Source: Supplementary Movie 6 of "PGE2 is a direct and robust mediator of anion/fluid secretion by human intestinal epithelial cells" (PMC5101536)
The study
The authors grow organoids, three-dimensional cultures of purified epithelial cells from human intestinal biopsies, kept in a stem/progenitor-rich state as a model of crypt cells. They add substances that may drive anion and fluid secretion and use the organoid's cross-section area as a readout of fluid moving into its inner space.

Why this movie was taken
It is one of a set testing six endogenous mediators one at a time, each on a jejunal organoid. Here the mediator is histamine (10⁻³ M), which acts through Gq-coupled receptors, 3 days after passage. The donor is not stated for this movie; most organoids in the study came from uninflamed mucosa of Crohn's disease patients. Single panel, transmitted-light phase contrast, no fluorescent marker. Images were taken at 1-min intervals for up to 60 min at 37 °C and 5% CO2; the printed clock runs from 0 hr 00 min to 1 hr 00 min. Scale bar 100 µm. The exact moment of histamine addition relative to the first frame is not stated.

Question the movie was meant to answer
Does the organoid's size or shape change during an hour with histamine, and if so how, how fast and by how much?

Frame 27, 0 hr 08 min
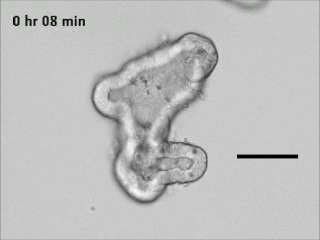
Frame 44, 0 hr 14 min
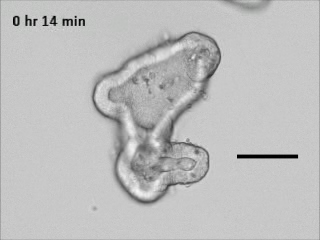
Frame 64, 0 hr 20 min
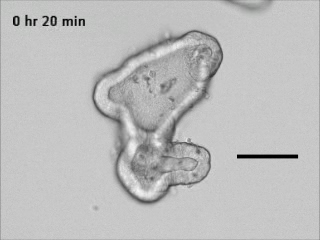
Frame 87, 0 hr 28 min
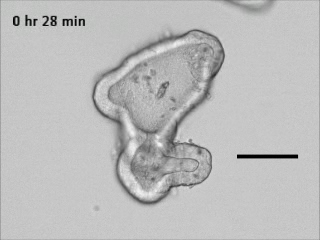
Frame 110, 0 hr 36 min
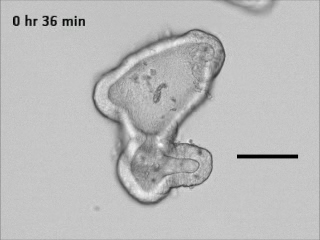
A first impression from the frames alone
Much of the early slowing may be geometric; net filling may stay nearly steady until roughly 28-36 min, then drop several-fold. Seen and measured in the notes: the chamber widens from about 65 to 105 µm between 8 and 36 min, then by only about 5 µm to 60 min. Inference: if its depth grew with its width, volume would scale with width cubed. The 8-14, 14-20 and 20-28 min steps then give similar volume gains per minute, while after 36 min the gain falls to roughly a quarter. The area curve would hide a sustained secretory phase followed by a real drop, which fits poorly with one brief Ca2+ spike. If the chamber grows as a cylinder of fixed length (width squared), the decline is smoother and starts earlier, so the result depends on the unseen depth.

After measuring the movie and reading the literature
Histamine-driven organoid filling may hold, then fades
In one gut organoid, fluid filling after histamine clearly slows after about 20 to 30 minutes, and if its unseen depth grows with its width the filling before that was nearly steady rather than fading from the start.

Chamber depth was never imaged and there is no vehicle control, so the steady phase is conditional and its cause untested.

The question is whether histamine-driven filling of this one jejunal organoid fades from the start, or only seems to because a flat image hides volume. I tracked the inner walls of the upper chamber on six chords. Mean central width rose from 65 µm at 8 min to 98 at 28, 103 at 36 and 112 at 60 min. The late gain is about 9 µm, not the reader's 5.

Width growth slows throughout. Squared, the rate is 2.41, 2.22, 1.87, then 1.05, 0.66, 0.52 % of final per min; cubed, it is flat to 28 min and then falls to about a third. The fall after 28 min appears in 6 of 6 chords under both. Early steadiness is weaker: under width², 8–14 and 14–20 min agree within 25% in 5 of 6 chords, 8–14 and 20–28 min in 4 of 6.

Lumen area divided by width stays at 141–147 µm, so the chamber widened without lengthening; this favours the square, if depth follows width. The wall thinned from 17.6 to 10.4 µm, which suggests out-of-plane stretching but cannot measure depth. Constant flux to about 18 min followed by gradual decay fits width² best (RMS 0.41 against 0.71 exponential and 0.77 abrupt), with an extra parameter.

The acetylcholine lumen, a clean oval, gives 4.1–4.7 %/min for 8–20 min as a spheroid, 0.5 by 28–36 min, then stops and shrinks. PGE2 outline area^1.5 falls early (2.12 to 1.13) but then holds near 1 to 60 min. VIP keeps growing; serotonin and bradykinin barely swell.

Evidence against: filling is fastest at 5–8 min, when focus drifts; for width², AIC prefers an exponential to an abrupt drop by 16; outline area^1.5 of the histamine and ACh organoids falls early, and the ACh axis product declines from the start. An exponential decline therefore stays a serious rival (0.4).

Desensitisation, leak, wall tension and late flow into the lower chamber, whose bud still grows after 36 min, are all untested as causes.

The source paper, the nearest opened, already calls histamine and ACh swelling limited and unsustained and suggests tachyphylaxis. It plots no histamine time course in Figs 2 and 3 or Supplementary Fig. S3; other supplementary figure pages were not opened. What is left is a modest geometric re-reading in one histamine and one ACh organoid.

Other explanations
1. Inflow falls from the first minutes (exponential), 0.4. For: raw width fits it (RMS 0.32); width² exponential beats abrupt two-phase (AIC by 16); 5–8 min is fastest; outline measures fall early. Against: constant-then-decay fits better for width² and width³; ACh spheroid rate flat for 8–20 min.
2. Mechanical limit or leak contributes to the late drop, 0.3. For: walls plateau near 10–11 µm; some forskolin organoids plateau; paper warns of leakage. Against: PGE2 and VIP organoids swell further with thinner walls. Not tested in this organoid.
3. Redistribution to lower chamber and bud contributes, 0.15. For: bud lumen height 21.3→24.6 µm from 36 to 60 min; neck opens late. Against: the bud is small and the whole outline also slows (area^1.5 -0.02 and 0.13 %/min after 48 min). Lower-chamber volume not measured.
4. Focus drift shapes the curve after 8 min, 0.15. For: strong drift in the first 5–8 min; contrast still changes 59→36. Against: the late slowing is in 6 of 6 chords.
5. Swelling unrelated to histamine, 0.05–0.1. No vehicle movie exists; serotonin and bradykinin organoids barely change.

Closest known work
Nearest: PMC5101536 (opened, the source): same movie, unsustained Gq swelling and tachyphylaxis already stated. New here: only the width-to-volume conversion, which moves the decline to about 20 min, and its match in the ACh oval.
PMC8235647 (passages opened): porcine spheroid area over 2 h with guanylin/enterotoxin and wall thinning; different agonists, no flux inference.
PMC11082751 (passages opened): murine carbachol Ca2+ and TNFα swelling by luminal area %; no histamine, no volume kinetics.
PMC9171199 (passages opened): gallbladder organoid forskolin swelling; no such phase found in those passages.
PMC10937908 (passages opened): area AUC and lumen-area readouts.
PMC13359489 (abstract opening only): Caco-2 histamine Ca2+ release within 50 s; no fluid.
Nine searches of titles and abstracts; absence is not proof. That area understates volume change is elementary geometry.

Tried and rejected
First polar contour tracked the outer edge; the second had a bad seed at frame 184; both replaced. The re-tracked area has a direction seam at frame 87, so its break at 26–28 min and the AIC values favouring two phases for area-based models (-14 to -42) are discarded. AIC from widths: width³ favours two-phase by 22, width² favours the exponential by 16, so AIC does not settle it. Cubic scaling not preferred because length stayed constant. Wall-volume conservation could not separate geometries. My earlier statement that all chords agree was too strong: it holds for the late drop, not for early steadiness.

